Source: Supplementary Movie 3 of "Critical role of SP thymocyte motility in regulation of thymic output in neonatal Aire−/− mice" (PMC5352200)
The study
The authors compare Aire-/- and Aire+/+ mice of different ages, asking whether and how Aire affects the exit of CD4 single-positive (CD4SP) T cells from the thymus.

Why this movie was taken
It is one of a set comparing slices by genotype and age. Sorted wild-type CD4SP thymocytes labelled with CFSE (green) were loaded onto a thymic slice from a 6-week-old Aire-/- mouse, without added CCL19, and incubated for 3 h. Blood vessels are labelled with Dylight594 lectin (red). The field is in the medulla. Two-photon stacks (13-17 sections, 2.5 µm apart) were taken every 20 s, 50-80 µm below the cut surface. Single panel; no clock; playback interval not stated. Scale bar 80 µm. A translucent blue rectangle in the last frame is not explained; it looks like a software selection box.

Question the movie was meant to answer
How do CD4SP thymocytes move within the medulla of this slice, and how fast and how far?

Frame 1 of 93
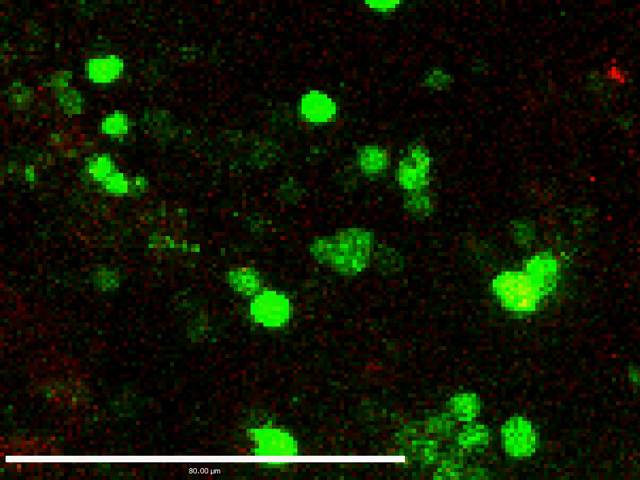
CD4SP thymocytes, the nearly mature T cells that have passed positive selection, are sitting 50-80 µm deep in the medulla of a slice that lacks Aire. In a normal thymus, such cells are known to be drawn here through CCR7, mainly by stromal CCL21; CCL19 also binds CCR7, but mice without it fill the medulla normally (PMC12717634). They then crawl among medullary epithelial and dendritic cells, testing their receptors against self-antigens, before S1P1 guides them out through vessels. Aire acts mainly in the medullary epithelium, driving tissue-restricted antigens and influencing chemokine expression. Because the CFSE-labelled thymocytes are wild type, the experiment asks how the Aire-deficient surroundings shape their movement.

After 3 h of incubation, the thymocytes have entered the tissue and lie scattered, most about 6-8 µm across, as expected for small lymphocytes. Many are compact and round, while a few look elongated or lobed and could be polarised crawlers. Others touch in pairs or small groups, which might be contacts, neighbours on a shared stromal cell, or overlap in depth. Fainter cells may be deeper, or hold less CFSE. Lectin marks only weak patches and one small spot, so no clear vessel, and hence no evident exit route, crosses this field. Shape alone cannot tell resting from migrating cells; the following frames must show that.

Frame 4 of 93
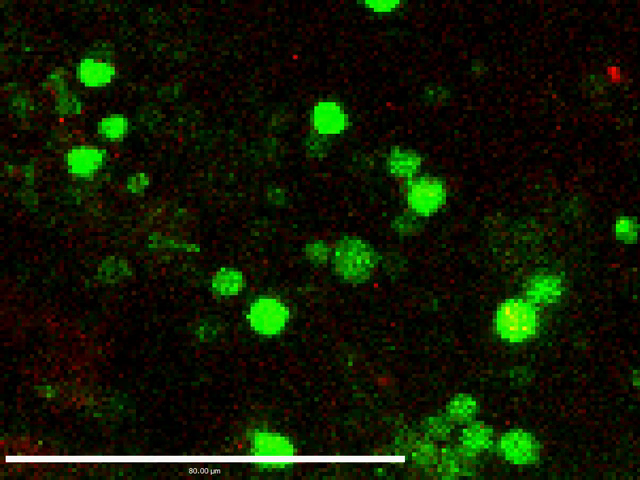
The CD4SP thymocytes are actively crawling, but at very unequal speeds and in different directions. If each frame is one 20 s stack, several cells have moved about 5-6 µm in a minute, while a neighbouring round cell and those cut by the field edge barely shift. That rules out tissue drift and suggests individual migration, with no shared direction yet.

The movement comes in steps. One central thymocyte hardly advances, then draws out a narrow point opposite its coming direction of travel, and next rounds up about 4 µm farther on. The point is probably a trailing uropod, pulled in by actomyosin contraction. On the left, what I counted as a touching pair now looks like one elongated cell, which contracted into a single body and left a small dim neighbour behind. Such squeezing probably reflects gaps in the stroma.

Another thymocyte brightens near the right side, probably rising from depth. Some pairs persist while moving, so contact does not mean arrest.

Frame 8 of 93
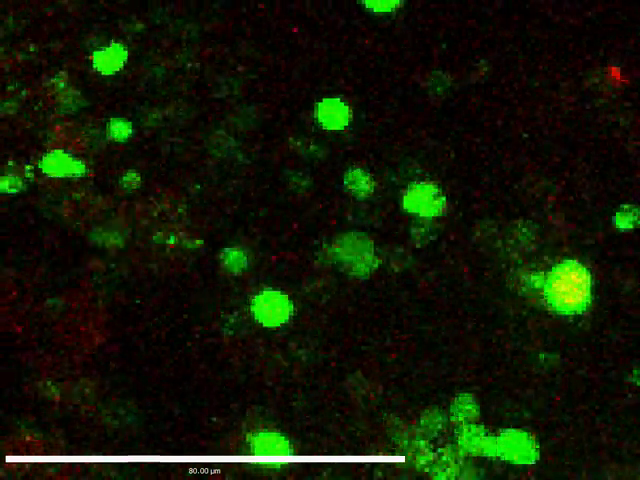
The CD4SP thymocytes keep migrating through the medulla in bursts, and their contacts prove short-lived. The brightest cell on the right advances slowly while overlapping its dimmer neighbour, then speeds up once past it, covering about 12 µm in 80 s (roughly 9 µm/min, if frames are 20 s apart). The small lobe now behind it could be its uropod or the neighbour left behind. The lectin-channel speckle inside it travels with the cell, so it is not a vessel. Other thymocytes that look equally CFSE-bright have little of it; bleed-through from a cell too bright for the display, lectin uptake and autofluorescence are all possible.

The pair near the centre separates: one thymocyte jumps about 7 µm between consecutive frames and then slows, while its partner hardly moves. This favours brief touching over a stable bond, perhaps as each cell follows its own path along stromal surfaces. At far left, one thymocyte stretches and crawls about 5 µm as another enters the field.

Several round cells barely move, and the lectin spot stays in place, so drift cannot explain the motion. Directions still differ, giving no sign of a shared chemotactic pull.

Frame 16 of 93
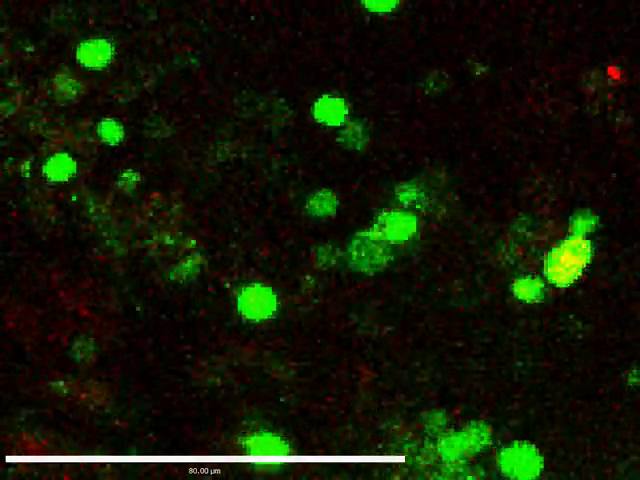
The CD4SP thymocytes migrate by pausing, meeting and turning, so individual cells travel farther than their net displacement shows. The brightest cell on the right goes back and forth by about 5-7 µm and ends only about 5 µm from its start, so its earlier fast advance was not a sustained run. It looks smaller and more elongated now, with a neighbour at each end. One has probably crawled in from the right; the other appears abruptly and may have risen from depth or been hidden behind it.

The central bright cell stays put for about 100 s, then covers roughly 9 µm in the last minute and now touches the large dim cell. A small dim thymocyte meets the round cell below, then leaves in another direction, consistent with a brief encounter rather than a stable bond. The lower elongated pair has also come apart.

Round cells at the top and lower centre barely move, perhaps pausing on stroma. No shared direction or exit appears.

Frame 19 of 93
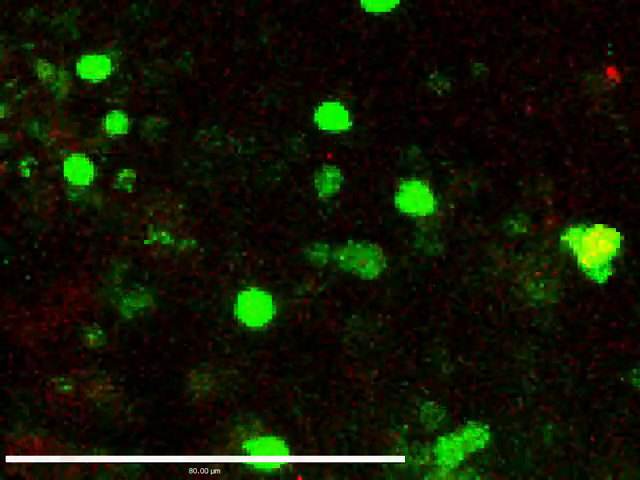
The CD4SP thymocytes are moving in all three dimensions, so flat tracks miss part of their travel. A bright cell at the lower right moves about 7-8 µm in 40 s (if frames are 20 s apart), dims along the way, then disappears. It has probably crawled out of the imaged depth rather than into a vessel, since lectin marks none there. The dim partner of the upper central cell moves off and vanishes similarly.

The central bright thymocyte first hesitates, then moves about 7 µm away from the large dim cell, ending another brief contact. On the left, a cell advances in two 5 µm steps, tapers at its trailing end, then rounds up about 4 µm back, perhaps an abortive step against stroma. The brightest cell still shuttles by 4-5 µm per frame, but its neighbours vanish and reappear as lobes, favouring overlap in depth over distinct arrivals.

Several round cells still barely move, so motility remains individual, without shared direction.

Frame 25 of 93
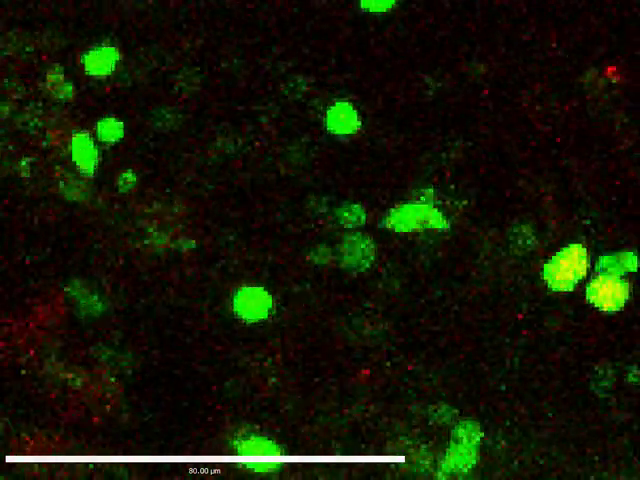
The CD4SP thymocytes show that fast crawling need not carry them far. On the right, a second strongly CFSE-labelled cell appears without crossing the field, then brightens, so it has probably risen from depth. Matched by nearest position, it and the original bright cell move about 4-9 µm per 20 s, turning sharply, yet stay in the same small area. They look too alike to exclude a swap of identities. The newcomer gains lectin-channel signal as it brightens, as any cell carrying both signals would on coming into focus; this does not show where that signal comes from. A small thymocyte also separates from the cluster, so at least one earlier lobe was probably a cell, not a uropod.

The central bright thymocyte points one way, then another, elongates and spreads, but ends only about 4 µm away. It is probably repolarising its actin cortex while probing stroma. A small dim cell instead travels about 8 µm to the large dim cell. The lower central round cell stays almost still, so motility remains unequal.

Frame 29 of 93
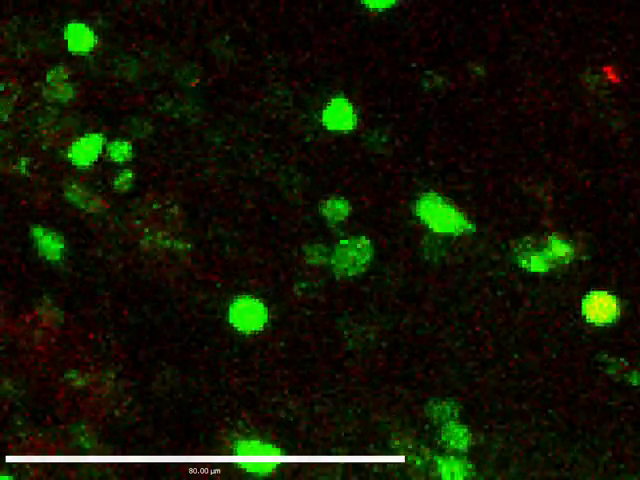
The CD4SP thymocytes now show a sustained run alongside confined crawling. On the left, a dim elongated cell advances 2.5-4 µm in every 20 s step along a nearly straight path, covering about 13 µm in 80 s (roughly 10 µm/min). It stays stretched along its route and brightens, so it has probably held one actin-rich front while nearing the best-imaged depth, perhaps along a stromal strand.

The central bright thymocyte instead reverses, rounds up, then stretches again, crawling roughly 11 µm for a net gain of under 5 µm, consistent with repeated loss and renewal of polarity.

Of the two brightest cells on the right, one becomes round and nearly stops. The other's signal falls abruptly; in its place appear two lobes, then one body, then two lobes again. It may have moved in depth and exposed others, or be one cell pinching through narrow gaps. Lectin marks no vessel there, so this is not evidence of exit.

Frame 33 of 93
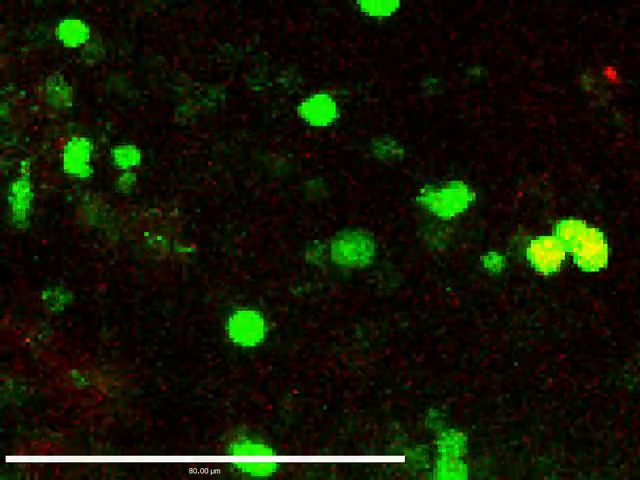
The CD4SP thymocytes on the right gather into a cluster by crawling within the plane and in depth. The two dim lobes separate from about 5 to 13 µm in one 20 s step, so they are most likely separate cells; this weakens my earlier idea of one cell pinching through gaps. One of them, or a cell rising beneath it, then becomes bright and round. The neighbouring bright cell holds still for about 40 s, then leaves its place within one step. By the end there are two or three touching bodies, and identities are uncertain. Lectin outlines no vessel there, so they are probably meeting on stroma or by chance.

On the left, what is probably the earlier runner goes another 11 µm, unevenly, and stays stretched. The central bright thymocyte gains only 3-4 µm while its pointed tip switches sides, fitting repeated repolarisation. The lower central round cell creeps under 3 µm, then stops, so round cells are not fully arrested.

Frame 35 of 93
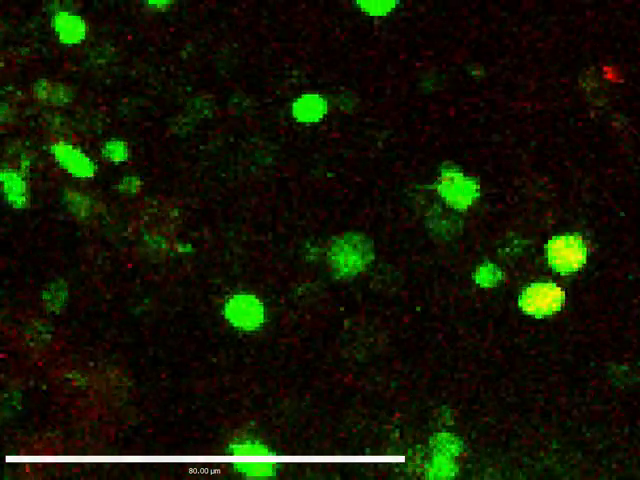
The clustered CD4SP thymocytes on the right come apart, so their contact was again brief. Three lobes resolve into two round cells, although a third could have left in depth. Both shift 3-4 µm in the first step while still touching. In the next, one barely moves while its nearest-position partner jumps about 9 µm, breaking the contact. A swap of identities, or one cell sinking as another rises, could mimic that fast step.

The central bright thymocyte rounds up, then advances about 3 µm with a lobe to one side and a thin strand, some 4 µm long, behind it. The strand is probably a retracting tail still stuck to stroma, but it appears only once and could be smear from movement during scanning.

The lower central round cell pauses, then moves about 3.5 µm without elongating, so its earlier stop was a pause. On the left, a small pair separates, while the probable runner advances slowly toward the field edge. There is still no shared direction.

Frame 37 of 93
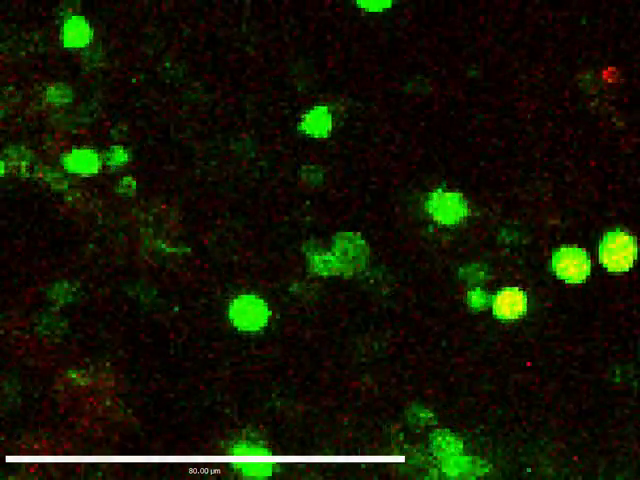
The clustered CD4SP thymocytes on the right keep breaking and remaking contacts, with three strongly CFSE-labelled cells now distinct. The lower one crawls away about 5 µm, then 2 µm (20 s steps assumed), and rounds up beside a small, weakly labelled thymocyte that has moved into its path. Its former neighbour shifts just over 2 µm and broadens into a two-lobed shape. In the next step a round cell stays at that place and another appears about 9 µm beyond it, near the field edge. The two lobes may have been overlapping cells that separated, but the newcomer could also have entered from the edge or from depth; division is not shown.

The central bright thymocyte loses its strand and briefly shows a short point on the other side. It then rounds up about 4 µm back, away from that point, as if its polarity had reversed. The lower central round cell pauses again. At far left, the stretched cell that was probably the earlier runner slips over the field edge, leaving only a faint trace, so the rest of its path is lost.

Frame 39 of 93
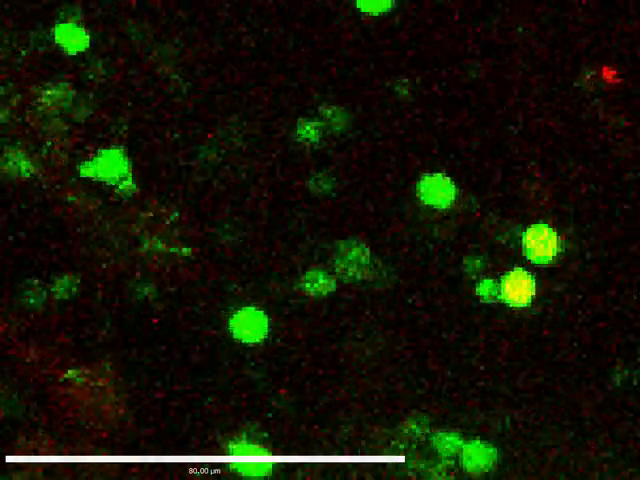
The CD4SP thymocytes on the right regroup, and leaving the imaged volume again changes which cells can be followed. Of the two bright cells near the edge, one remains after 20 s (if frames are 20 s apart). By nearest position, it is the inner cell, crawling about 4-5 µm per step while its partner left sideways or in depth. It nears the lower bright cell, which moves 3-4 µm overall with the small, weakly labelled thymocyte still beside it, so contact does not arrest either.

On the left, an elongated thymocyte advances about 5-6 µm into its small neighbours, keeping a tapered rear, probably its uropod. An upper central cell scarcely moves, then loses most of its signal in one step, leaving two dim lobes; it has probably moved in depth.

The central bright thymocyte elongates, then rounds up about 4 µm on. The lower central cell creeps 2.4 µm while staying round, so roundness does not mean arrest.

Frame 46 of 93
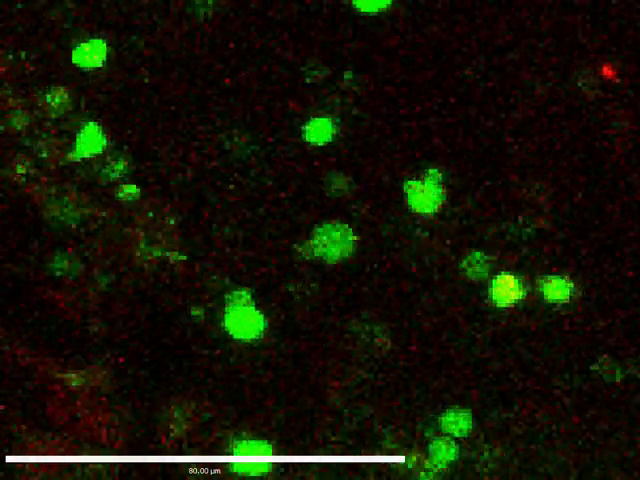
The CD4SP thymocytes show a directed approach to another cell, while the brighter cells turn or linger locally. A small, weakly labelled thymocyte leaves the large dim cell and crawls about 11 µm in roughly 80 s (20 s steps assumed) to the lower central round cell. There it slows to 1-3 µm per step and slides along it, while the round cell hardly moves. Adhesion or a shared stromal path could explain this; attraction is not shown.

The central bright thymocyte changes from round to hooked, elongated and two-lobed, yet ends only 2-3 µm away, fitting further repolarisation without a stable front. On the left, a thymocyte withdraws about 7 µm toward its tapered side, so that taper may have been a forming front, not the uropod I suggested.

The upper central cell's strong signal returns within one step, supporting a move in depth. On the right, the bright pair touches, then parts.

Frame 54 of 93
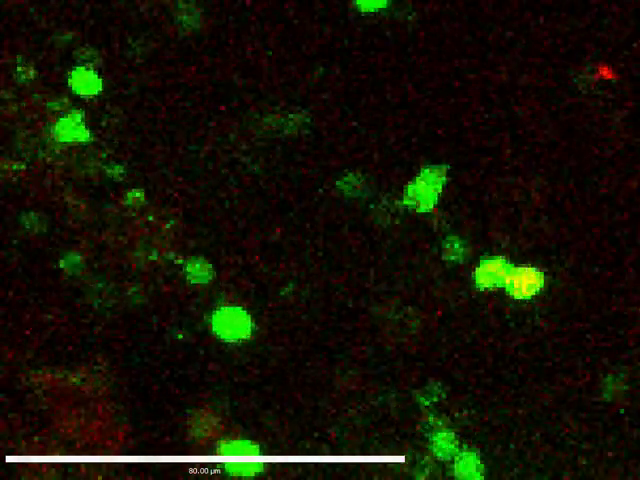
The CD4SP thymocytes keep trading contacts and leaving the imaged depth. The small, weakly labelled cell leaves the lower central round cell, crawling about 9-10 µm within roughly 80 s (20 s steps assumed), then pauses apart from it. The long approach I highlighted therefore ended in a brief encounter, with no lasting attachment.

Near the lower edge, by nearest position, one cell crawls about 9 µm around its partner, which scarcely moves; they stay about 6-7 µm apart centre to centre. This could reflect adhesion or a shared stromal strand. On the left, the lower of two bright cells first moves off, then turns and crawls back, becoming wedge-shaped, while the upper one stays round and almost still. In the last 40 s the upper cell closes most of the gap by crawling about 6 µm toward it, so their centres come from about 17 to 10 µm apart.

The upper central cell speeds up, then fades to a smear. The large dim cell drifts slowly before abruptly giving way to a small faint body. Both have probably moved in depth, since no vessel is outlined there. The central bright thymocyte stretches a long point, retracts it and ends only about 1 µm away, again unable to hold one front.

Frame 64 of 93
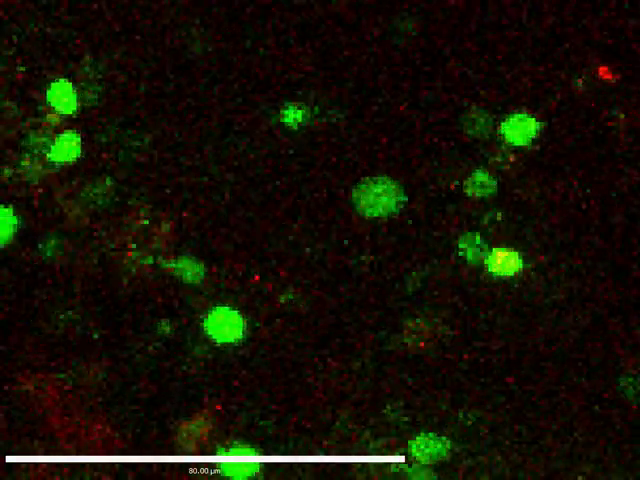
The central bright CD4SP thymocyte finally breaks into a sustained run, so its long confinement was a phase and not a fixed inability to hold a front, as I had implied. It starts slowly, covers about 17 µm in roughly 100 s (20 s steps assumed; about 10 µm/min), stretches during the fastest part, then rounds and slows. It has probably stabilised one actin-rich front. A small, weakly labelled thymocyte briefly touches the cluster on the right, then crawls about 11 µm the same way, some 10-13 µm behind. A shared stromal path could explain this, but so could chance. The runner ends nearer the lectin spot but still about 20 µm away, so exit is not shown.

The left pair meets, stays together for about 100 s, then parts. The large dim cell probably returns from depth; it is up to 11 µm across, perhaps a blast or a flattened cell. The lower central round cell remains nearly still, so the run is not tissue drift.

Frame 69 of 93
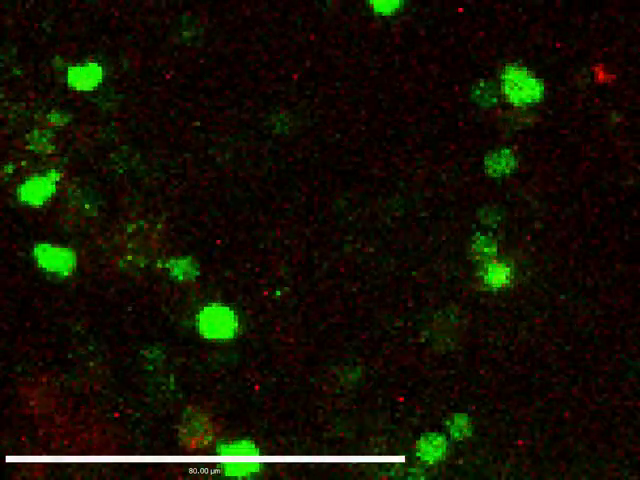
The central bright CD4SP thymocyte keeps its new direction but no longer runs steadily. It gains about 9 µm in roughly 100 s, mostly in one step of 4-5 µm (20 s steps assumed). Early on it extends a point toward the lectin spot, withdraws it, and crawls on roughly 16 µm from the spot, so exit remains unsupported. Two weakly labelled cells, one beside it and one behind, each move about 6 µm the same way. This strengthens the idea of a shared stromal path, though it is still not proof; the cluster below does not follow.

On the left, a thymocyte enters stretched, then slows and rounds up. One member of the parted pair accelerates away, elongates, and ends with a point behind it, probably its uropod.

The large dim cell and the upper central cell fade with little sideways movement, probably leaving in depth; a slight focal shift could contribute. The right cluster's brightest cell dims in both channels, which fits movement out of the best-imaged depth and says nothing about the origin of its lectin-channel signal.

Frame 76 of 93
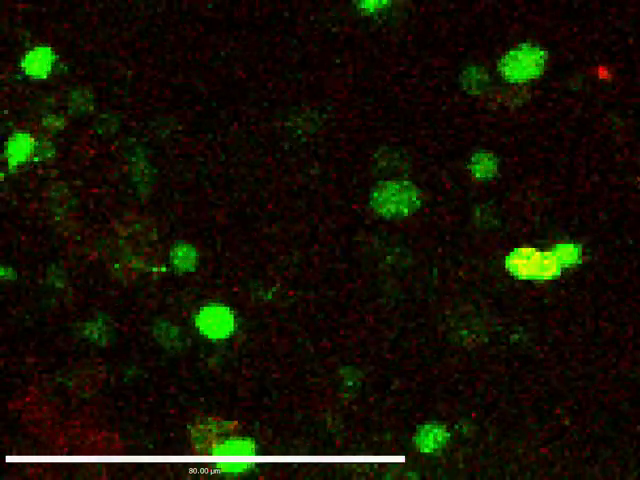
The CD4SP thymocytes switch modes again: the central bright cell's run ends while cells on the left speed up. The former gains about 4 µm in the first 40 s (20 s steps assumed), then stalls and reshapes, still some 16 µm from the lectin spot. The dim cell behind it moves sideways, weakening my shared-path idea.

On the left, the upper bright cell crawls about 10 µm with a brief pause. Another nears the field edge, turns sharply and goes about 8 µm in the last minute. The third advances, reverses and leaves the field, its rear tapered, probably a uropod. The lower central round cell stays still.

The large dim cell returns where it vanished, supporting movement in depth. In the right cluster, a faint body gives way within one step to a bright, elongated one, perhaps overlapping cells, with a neighbour attached. It has strong lectin-channel signal, yet bright cells on the left have almost none. Bleed-through alone is therefore doubtful; autofluorescence or lectin uptake is possible, and cells carrying both signals may not be ordinary CFSE-loaded thymocytes.

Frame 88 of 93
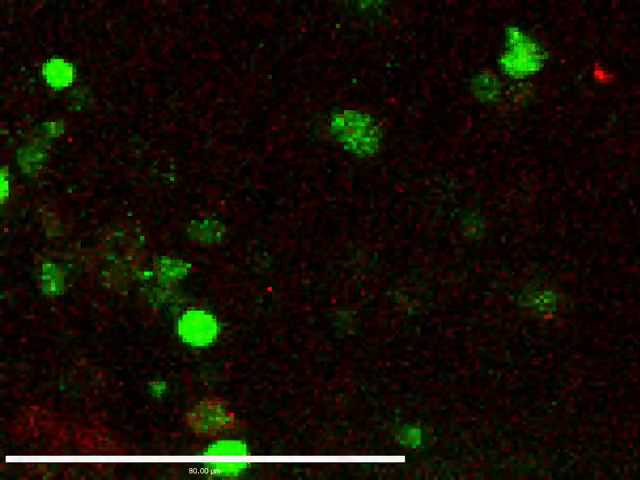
The CD4SP thymocytes swap modes again: the large dim cell, which mostly lingered or faded before, now migrates while the former runner stays put. The large cell covers about 15 µm net in 4 min (20 s steps assumed), including nearly 10 µm in one 40 s stretch, and meets a small, weakly labelled thymocyte. It later looks two-lobed, perhaps from overlap. So it is motile, making a merely flattened, passive cell less likely.

The former runner ends only 1-2 µm away, with a dim neighbour still beside it. It points toward the lectin spot, then sideways to it, but its centre comes no closer than about 15 µm; its actin front is probably re-forming in successive directions.

The right cluster shrinks to one round cell, which then fades in both channels. It probably left in depth, as no vessel is outlined there. Two other cells on the right dim as well, but bright cells on the left do not, so a uniform focal shift is unlikely. The lower central round cell shifts about 3.7 µm without elongating, but the faint stromal patch beside it shifts about 3 µm the same way. The tissue is therefore slowly deforming and carries the round cell with it; active crawling by that cell is not shown here.

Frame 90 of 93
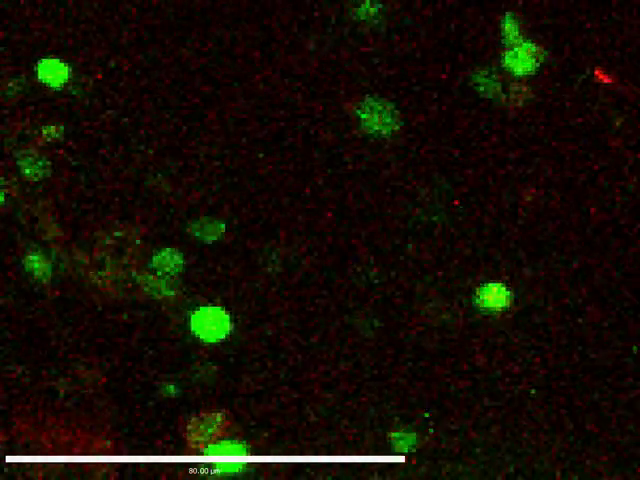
A CFSE-bright thymocyte returns to the imaged depth on the right, so the fading in my last note probably reflected a reversible move in depth and not loss from the medulla. It brightens in one step about 7 µm from a faint cell near the right edge (20 s steps assumed), then crawls about 3 µm the same way. Its identity is uncertain, because another could have risen there. Its lectin-channel signal is strong at first, then weakens while CFSE stays bright; equally bright cells on the left lack it, so bleed-through alone remains doubtful.

The large dim cell pauses and becomes more compact, then covers over 5 µm in one step. The former runner's body stays put while a lobe some 6 µm long lengthens, not toward the lectin spot. This is probably a new front, though an overlapping neighbour could look similar. On the left, a bright round cell pauses, then shifts about 2.5 µm without elongating, while the one at the lower edge stays still, so drift is unlikely.

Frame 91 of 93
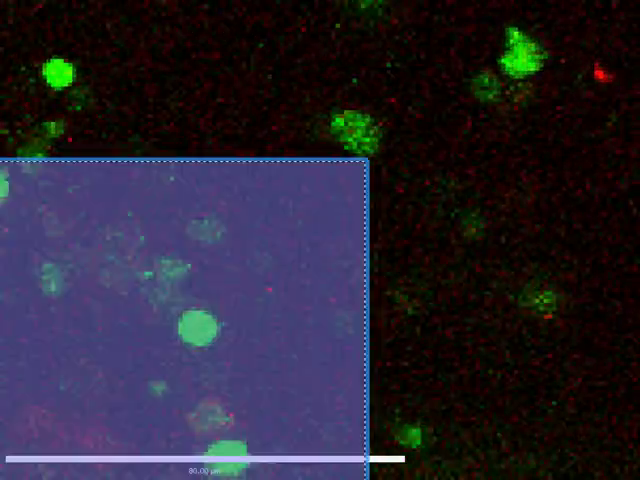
The CD4SP thymocytes show no new behaviour in this step, because the movie appears to jump back in time. Every cell outside the overlaid rectangle has the same place, shape and brightness as three frames earlier (frame 88), down to the background grain. The CFSE-bright cell on the right is absent again, with only the faint cell toward the right edge; the large dim cell is back in its two-lobed position, and the former runner again has a wedge-shaped body with a short lobe. Cells crawling independently would not all return exactly to an earlier state.

The apparent disappearance on the right, the large cell's step of about 5 µm and the shortened lobe are therefore not events in the tissue. They say nothing about exit, motility or a failed protrusion. The rectangle looks like a software selection box, so the weaker CFSE inside it is not a cell response either.

